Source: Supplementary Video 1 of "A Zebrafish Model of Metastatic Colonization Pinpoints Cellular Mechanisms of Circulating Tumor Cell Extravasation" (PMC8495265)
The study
The authors inject fluorescent canine osteosarcoma cells (lines D17 and HMPOS) into the circulation of living zebrafish embryos at 48 h post-fertilisation, follow them by intravital imaging, and later recover cells for RNA sequencing.

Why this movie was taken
It is the representative time-lapse of injected tumour cells in and around the vessels. The embryo is Tg(fli1a:EGFP), with fluorescent blood vessels, shown here in red; tumour cells are shown in cyan. The colours are display colours: the vessel reporter is EGFP, and non-fluorescent tumour cells were labelled with DiI. Which of the two lines is shown is not stated. Three panels: vessels (left), tumour cells (middle), merge (right). The anaesthetised embryo is held in agarose at 32°C and its tail is imaged by light-sheet microscopy; z-stacks were processed as maximum intensity projections, so depth is flattened. The printed clock runs from 0 to 795 min, about 5 min per frame; time since injection is not given. Scale bar 20 µm.

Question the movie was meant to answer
Over several hours, where are the tumour cells relative to the vessels, how are they grouped, and does the shape of the vessels or of the cell groups change?

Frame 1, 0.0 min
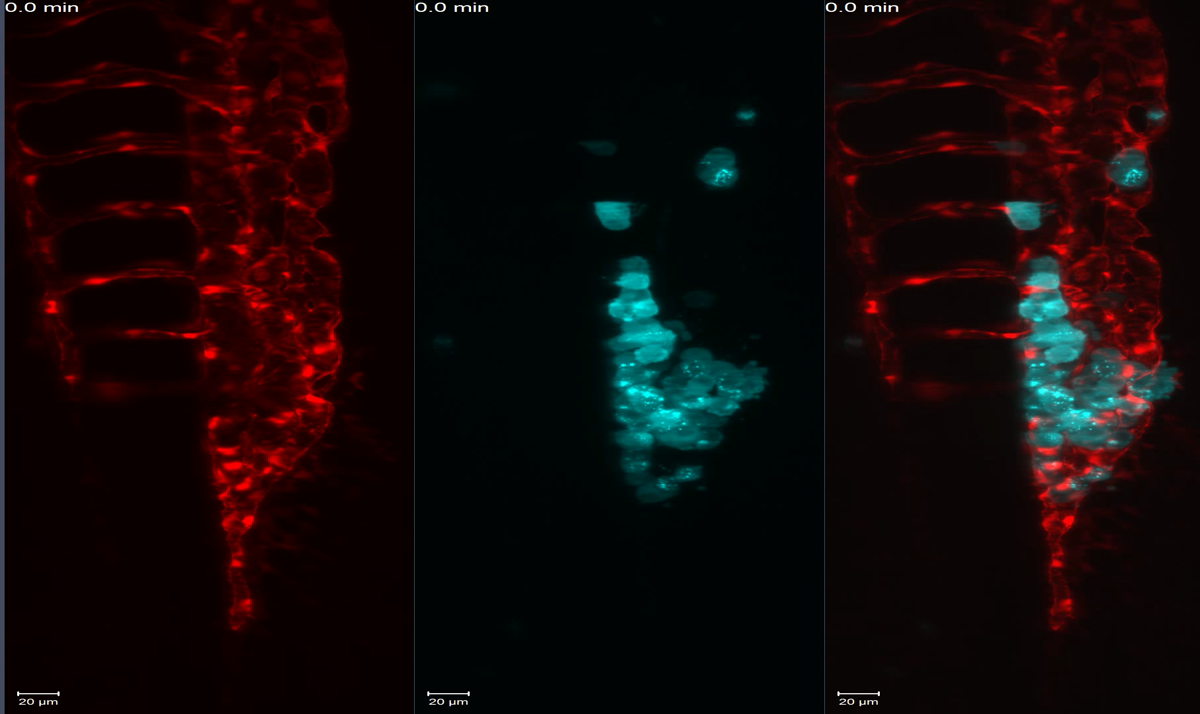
This is the vascular loop of an embryonic zebrafish tail. Blood runs tailward in the caudal artery, turns and returns through the caudal vein plexus, a honeycomb of venous channels on the ventral side. Intersegmental vessels climb between the somites to a dorsal longitudinal vessel, and fli1a:EGFP in the endothelium outlines all of these. In other zebrafish xenografts, circulating tumour cells also arrest here, where flow is slow enough to permit it [PMC8222393]. The movie asks whether arrested osteosarcoma cells stay put, regroup or leave, and whether the vessels remodel around them.

At the start, many cells have already lodged. A column of cells stacked almost single file follows the line of the caudal artery, as if moulded by its lumen, and merges tailward with a broad cluster across the plexus. A few cells sit alone headward, one of them at the base of an intersegmental vessel, so size and vessel calibre probably contribute to arrest. Bright puncta within many cells could be internalised DiI. The endothelial mesh looks sparse beside the densest cells, perhaps displaced or optically masked. Some cells reach about 12 µm past the ventral vessel edge. No labelled channel lies over that spot at any depth, so those parts are probably outside the vessel, unless a very thin wall still covers them; how they got there is not seen.

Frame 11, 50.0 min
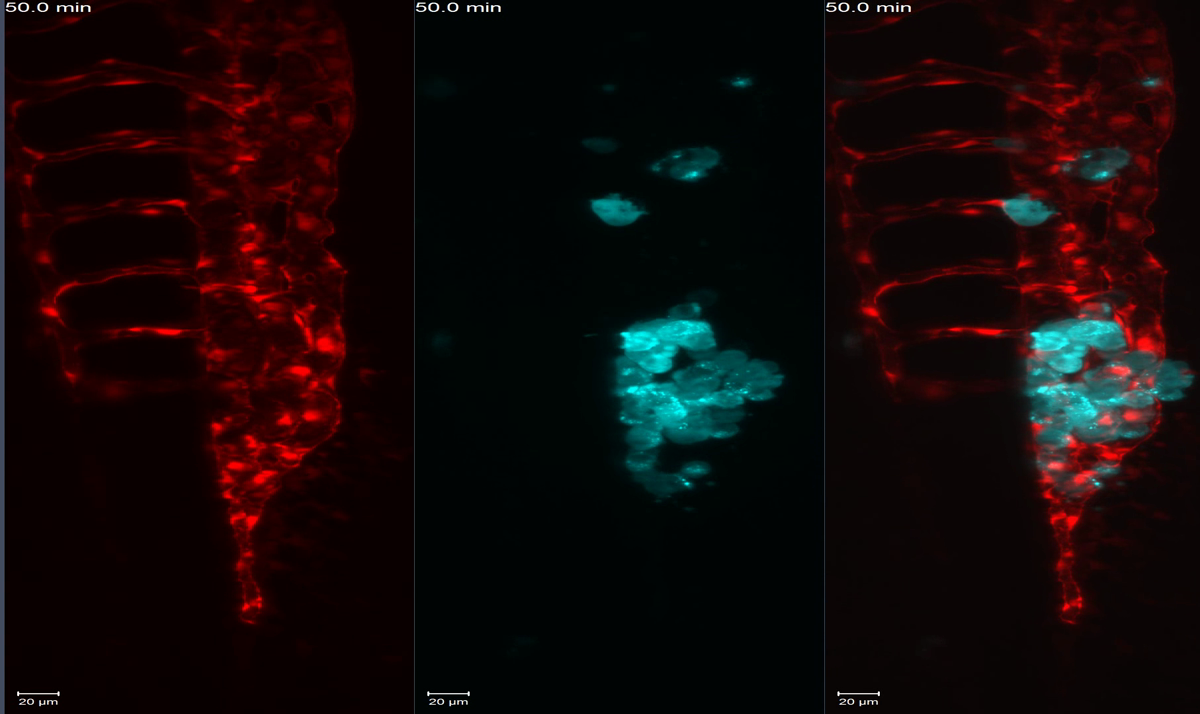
The arterial plug is giving way: its cells shift tailward and ventrally to join the plexus cluster. The column shortens slightly within the first 10 minutes and then mostly holds, while cells at its base spread ventrally. Between 40 and 50 minutes its upper part collapses by roughly 40 µm, leaving a compact mass level with the last intersegmental vessel. Such a sudden collective step suggests blood pressure pushing deformable cells through an arteriovenous connection, although cell contraction or adhesion could contribute; flow itself is not visible.

The lone plexus cell behaves differently. By 15 minutes it has changed from round to elongated and irregular and shifted dorsally, then it stays there, consistent with spreading on or squeezing along endothelium. The cell at the intersegmental vessel base reshapes but remains lodged.

The endothelial mesh around the cluster now looks more rounded, perhaps stretched or rearranging around the cells. Past the ventral margin, tumour cells gain ground: the area they cover outside the vessel roughly doubles by 50 minutes while the tail barely drifts, and they round up there. That fits cells squeezing outward, helped perhaps by pressure from the plug behind them.

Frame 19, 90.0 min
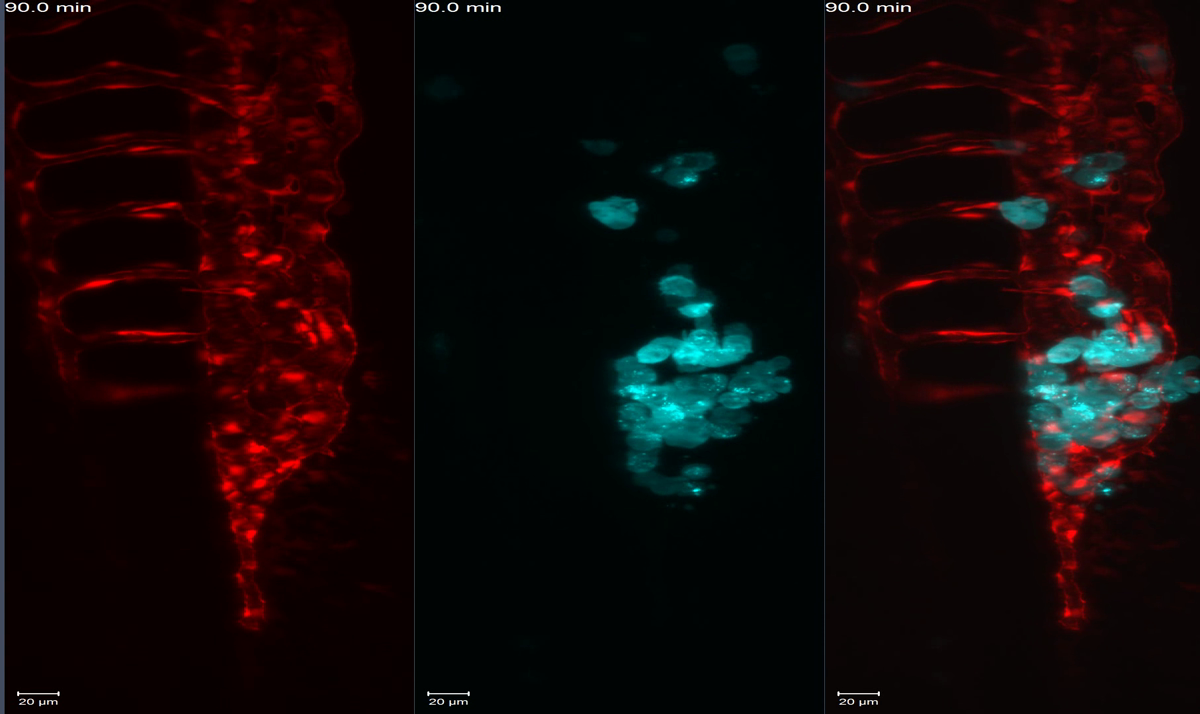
Part of the cluster is loosening, and its cells move toward the head along the plexus, the route venous blood takes. Within 5 minutes of the last note the upper mass splits: a short stack of rounded cells remains on the artery line, while neighbouring cells form a column that extends headward by about 65 minutes. Between 75 and 85 minutes the arterial stack gives way, with cells shifting ventrally and tailward, and by 90 minutes two cells sit ahead of the mass. This stepwise passage supports the idea of pressure driving plugs through the arteriovenous turn, although active crawling could contribute.

A pair of dim, touching round cells appears near the ventral plexus edge farther headward by 55 minutes. The two turn from side by side to one behind the other and creep about 18 µm headward between 65 and 90, as if threading a channel in the direction of venous flow. They may have been released from the cluster, but no path links them.

The deeper cluster, the intersegmental-base cell and the lone plexus cell hold their places for now. Past the ventral edge, tumour cells cover somewhat more area outside the vessel than at 50 minutes, and a rounded lobe there begins to point headward. The vessels keep their overall layout.

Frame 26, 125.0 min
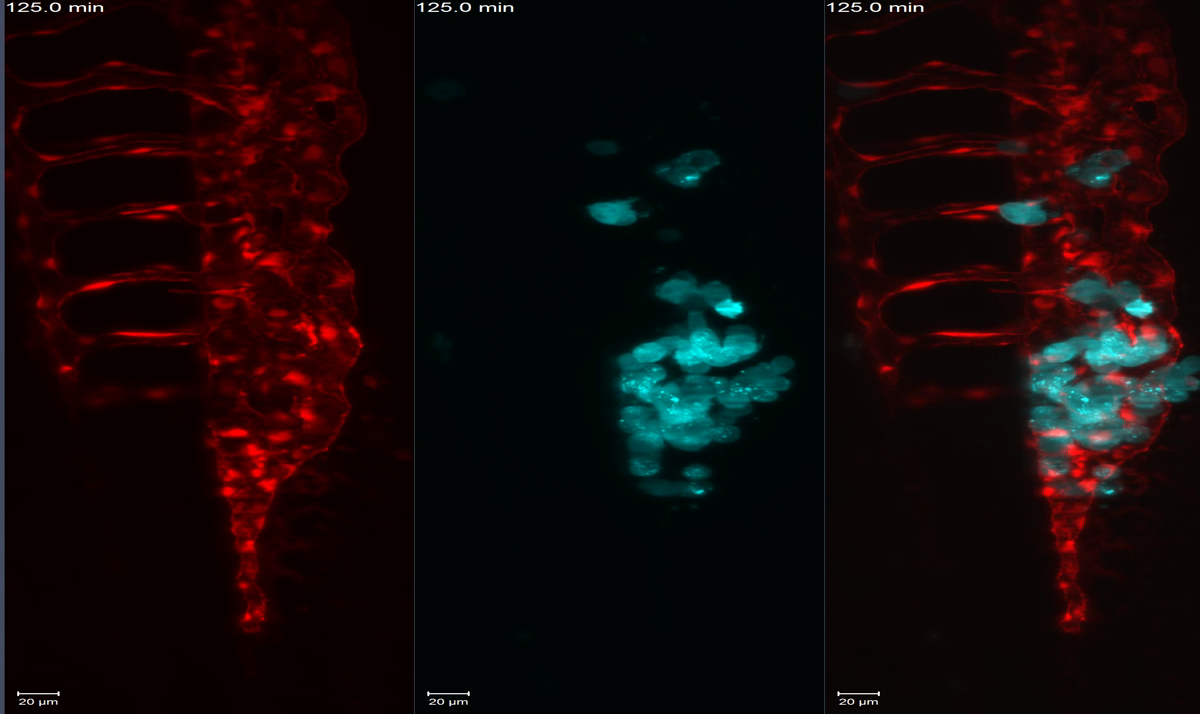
Arrest in the plexus is still reversible for some cells while the main cluster is now largely stable. The pair of dim round cells near the ventral plexus edge is gone within 5 minutes. Venous flow probably carried them headward, although movement out of the imaged depth or death is possible.

The cells just ahead of the mass rearrange mostly by 100 minutes. The brightest slides about 15 µm ventrally, and another rounded cell becomes visible beside it, forming a short arched chain that then nearly stops. The curve suggests cells following a plexus channel and jamming again, though crawling along endothelium would look similar.

The cell at the intersegmental vessel base smooths from lobed to a compact, blunt form by 100 to 110 minutes, then from about 115 puts out a short pointed process and a small bleb-like piece toward the plexus, without advancing. It may be probing or testing adhesion while its body stays moulded by the lumen. The cells beyond the ventral edge keep the ground they gained but add little. Endothelial signal shifts locally, but the vascular layout persists.

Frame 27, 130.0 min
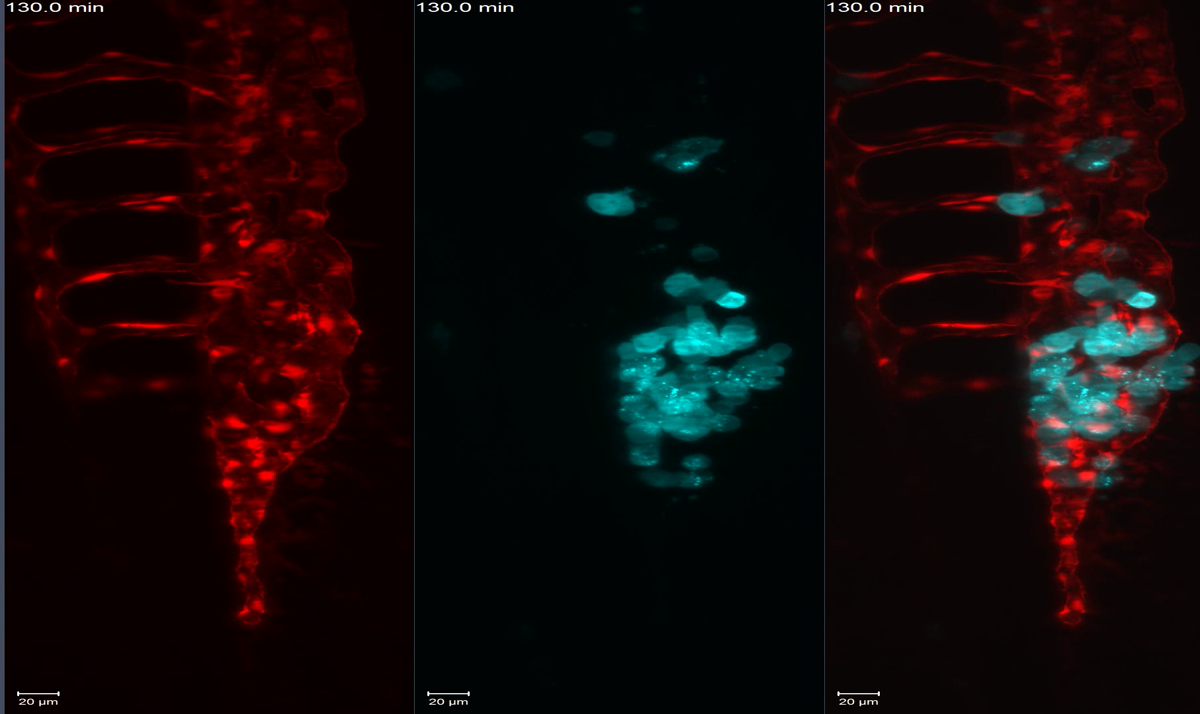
Another tumour cell has come to rest in the plexus a short way headward of the arched chain, so cells are still moving through these channels while the main cluster stays jammed. The newcomer is a dim, rounded cell that was absent at 125 minutes, and it lies within the vessel outline in projection. Its place on the venous side would suit a cell shed from the mass or chain and carried headward, but its arrival falls between frames. A cell entering from another channel or depth is equally possible, and the earlier dim pair shows that such a stop may be brief.

The brightest cell of the chain changes from ragged to a smoother, more compact shape, probably through cortical tension or renewed confinement by the channel wall.

In the same 5 minutes the vessels and lodged cells jump headward together by about 5 to 7 µm. That is an abrupt shift of the whole tail, perhaps a twitch or a slip in the agarose, rather than migration, and it could itself have jostled loosely held cells. Relative to the vessels, the cells at the intersegmental base and past the ventral edge hold position.

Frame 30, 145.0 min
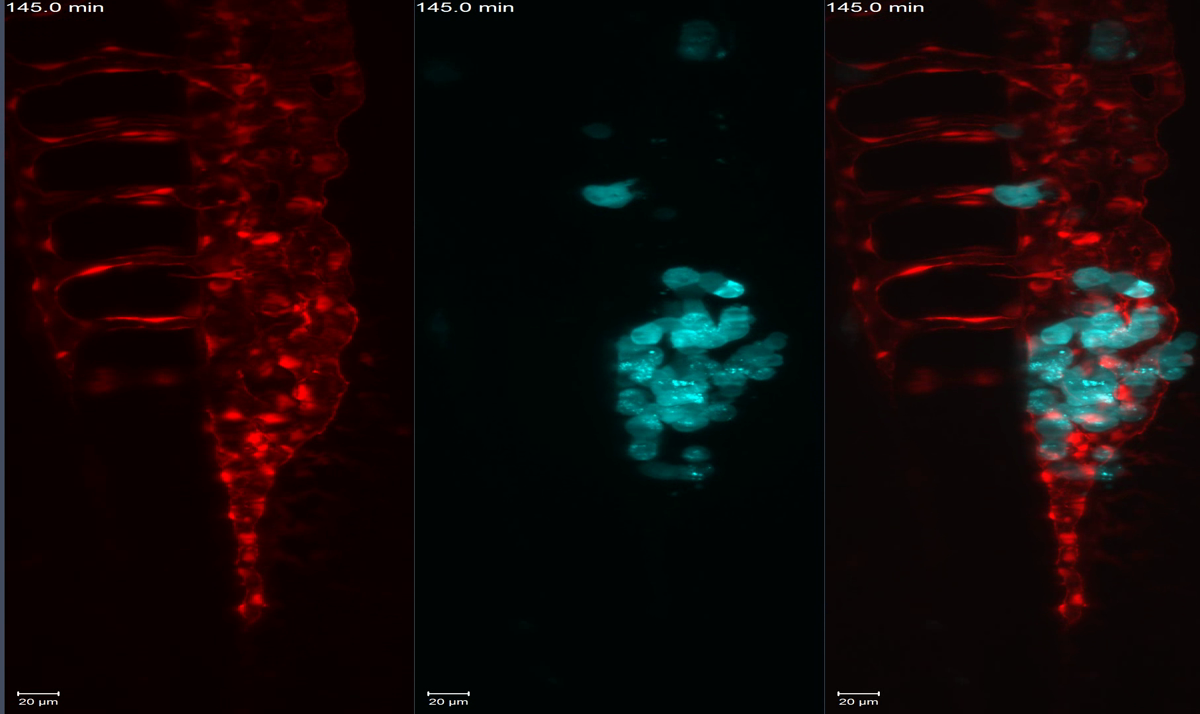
The lone plexus cell, lodged for over two hours, lets go between 135 and 140 minutes, so even a long stay need not be firm arrest. As its site empties, a dimmer, two-lobed cell of similar size, with a bright punctum beside it, appears about 65 µm headward within the plexus outline and is still there at 145 minutes. It carries roughly 60% of the lost cell's signal. It is probably the same cell, lying deeper or having shed material, carried by venous flow and caught again, though the move falls between frames. Small tumour-signal specks near the old site could be membrane fragments torn off on release. The whole tail jumps headward again, by about 4 to 5 µm, in the same interval, so a body movement or a surge of flow may have dislodged it.

The dim newcomer from 130 minutes also disappears by 140, another brief stop, and a second dim cell shows at the ventral edge at 140 only. By contrast, the cell at the intersegmental vessel base stays put and lengthens its pointed projections toward the plexus, suggesting active probing or adhesion.

In the main mass, one cell on the headward edge lengthens slightly, while the chain and the cells past the ventral margin hold position apart from the shared headward shift. The vessel layout persists.

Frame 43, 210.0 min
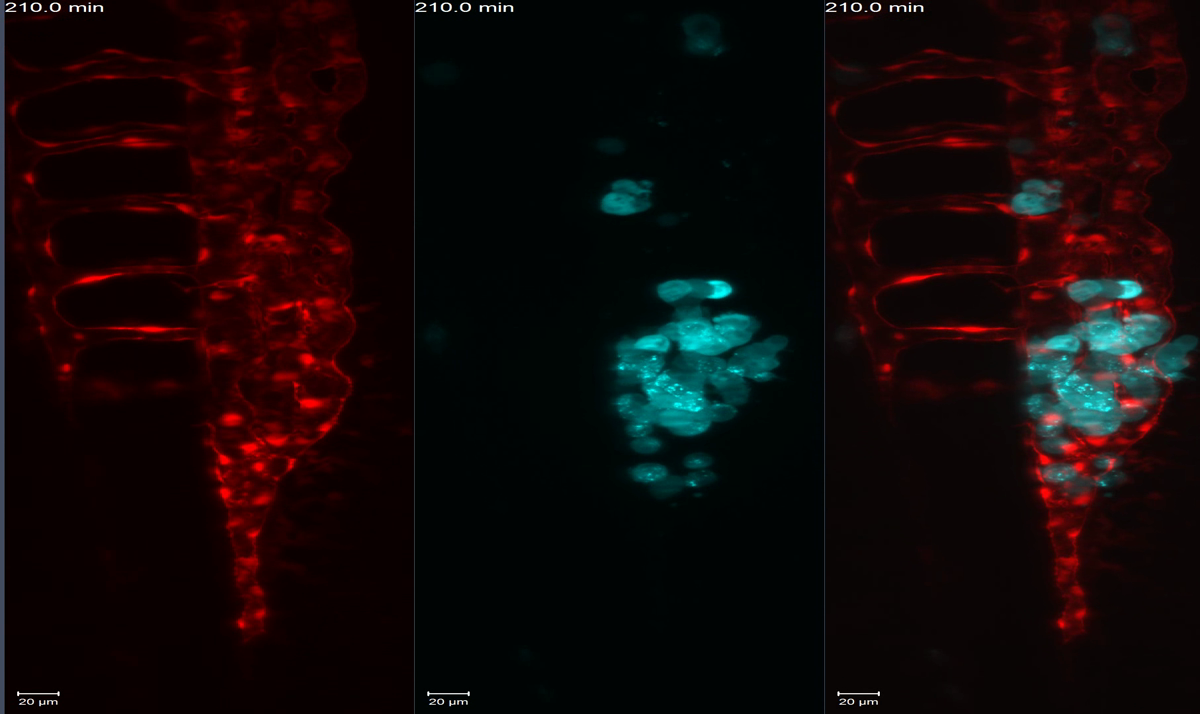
Arrest has become firmer and the tumour cells are mostly changing shape in place. The cell released from the plexus stays at its new headward site throughout, so it is lodged again. The cell at the intersegmental base grows more ragged, with branching projections until about 180 minutes, then from about 190 rounds into a compact group of lobes, a few micrometres farther ventrally. Blebbing, partial withdrawal from the vessel mouth, division, or two overlapping cells separating could all look like this.

The arched chain straightens and stays jammed. In the main mass, cells pack into smoother forms, while at its tailward end a short column breaks apart from about 180 minutes and an elongated cell there rounds up by about 195, probably as confinement or adhesion eases.

Around the mass, the endothelium shows clearer, rounded loops. One large loop near the ventral edge surrounds a dim tumour cell, so endothelium may be fitting itself around a lodged cell. Dorsally, level with the chain, an endothelial process pokes across the axial vessel border at about 165 minutes, shortens by 190 and pushes out again, branched, by 200: the start of a sprout. The cells past the ventral edge gain no clear ground, but one extends a fine spike outward by about 200.

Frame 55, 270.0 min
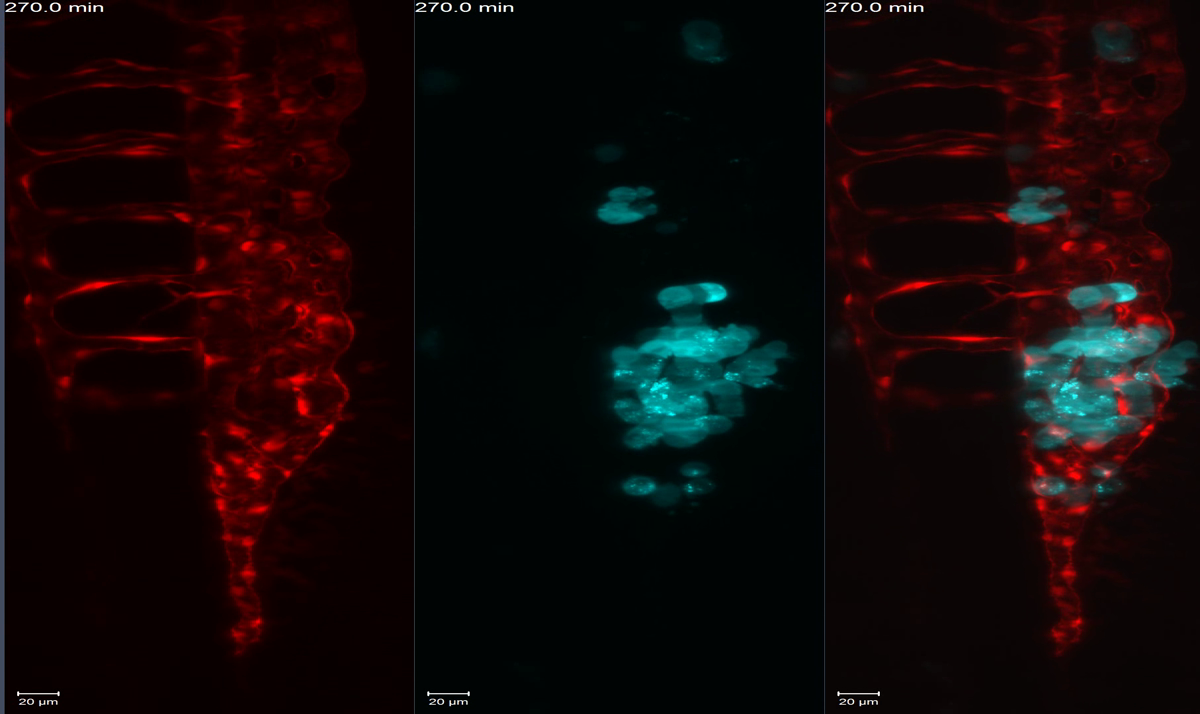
An endothelial cell is now sprouting. Between the last two well-outlined intersegmental vessels, a process from the axial vessels, already across their border at 210 minutes, pushes dorsally into the somite territory, level with the jammed chain of tumour cells. By 220 it forks. One short arm meets the headward intersegmental vessel by about 245 to 250, enclosing a small gap, and a long, fine branch extends tailward over the same time. A brighter stalk persists, as expected of a tip cell probing with filopodia. In the trunk, secondary sprouts from the vein normally join intersegmental vessels and turn them venous, or form lymphatics [PMC6737902], so normal secondary sprouting is at least as plausible as tumour-derived signals or altered flow around the plug; no lumen is visible.

On the ventral margin, endothelium also throws out a short spike at about 240 to 255 minutes that is gone by 270.

The chain, the main mass and the cells at the intersegmental base stay lodged while the tail drifts slightly tailward. Cells in the upper mass flatten and pack more tightly. The large ventral endothelial loop becomes more angular but stays clearly outlined around its dim tumour cell, so it is reshaping with the cell rather than steadily widening. Cells beyond the ventral edge keep short processes and make little outward progress.

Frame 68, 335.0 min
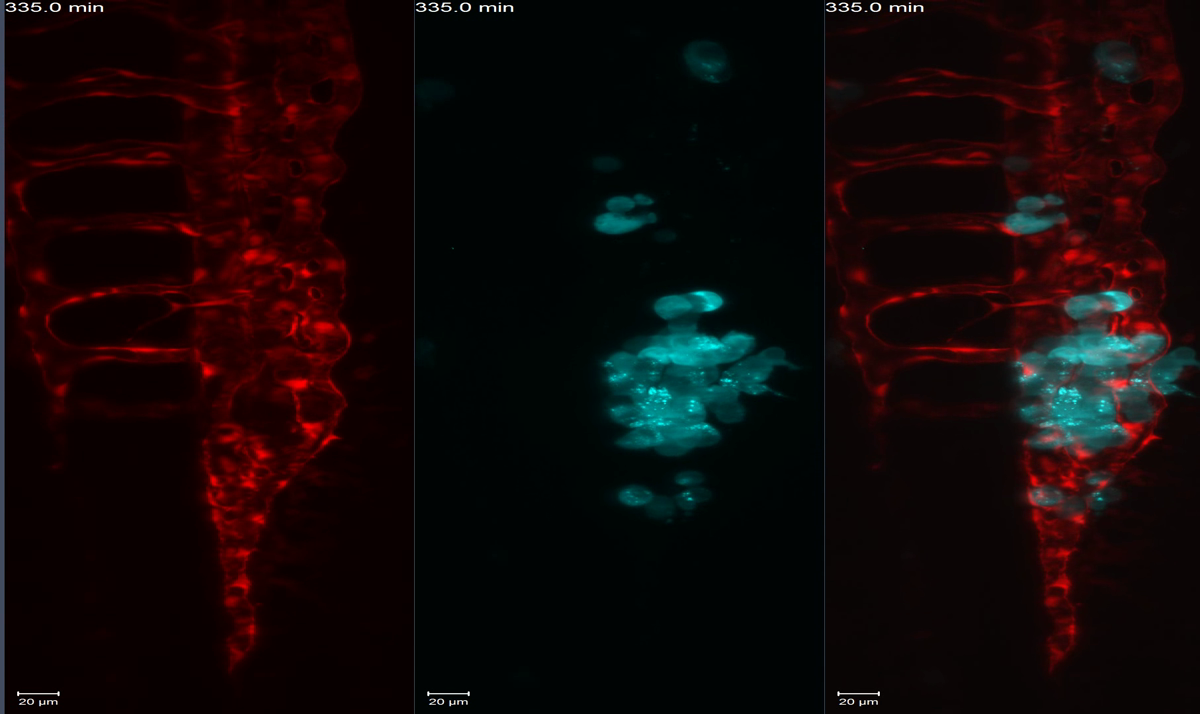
Tumour cells past the ventral vessel edge are extending longer processes. Short outgrowths have been present there, but after about 295 minutes they draw out into tapered points directed away from the vessel, reaching roughly 26 µm beyond its edge by 335. This suggests active protrusion into tissue. Because no labelled vessel lies over these cells at any depth, an extravascular position is now likely, although their bodies barely advance and the wall crossing itself is not shown.

The endothelial sprout is stable rather than a passing probe. Its stalk and fork become better defined, its short arm stays joined to the headward intersegmental vessel in projection, and the fine tailward branch now reaches close to the next one. That would suit a tip cell seeking a partner, but no lumen is visible. On the ventral margin just tailward of the mass, endothelium forms a short outward spike from about 285 to 295 minutes, the second brief protrusion on this margin.

The ventral loop stays clearly outlined around its dim tumour cell, and further endothelial outlines sharpen inside the mass, supporting reshaping around tumour cells rather than steady widening. The chain and mass remain lodged apart from shared tailward drift.

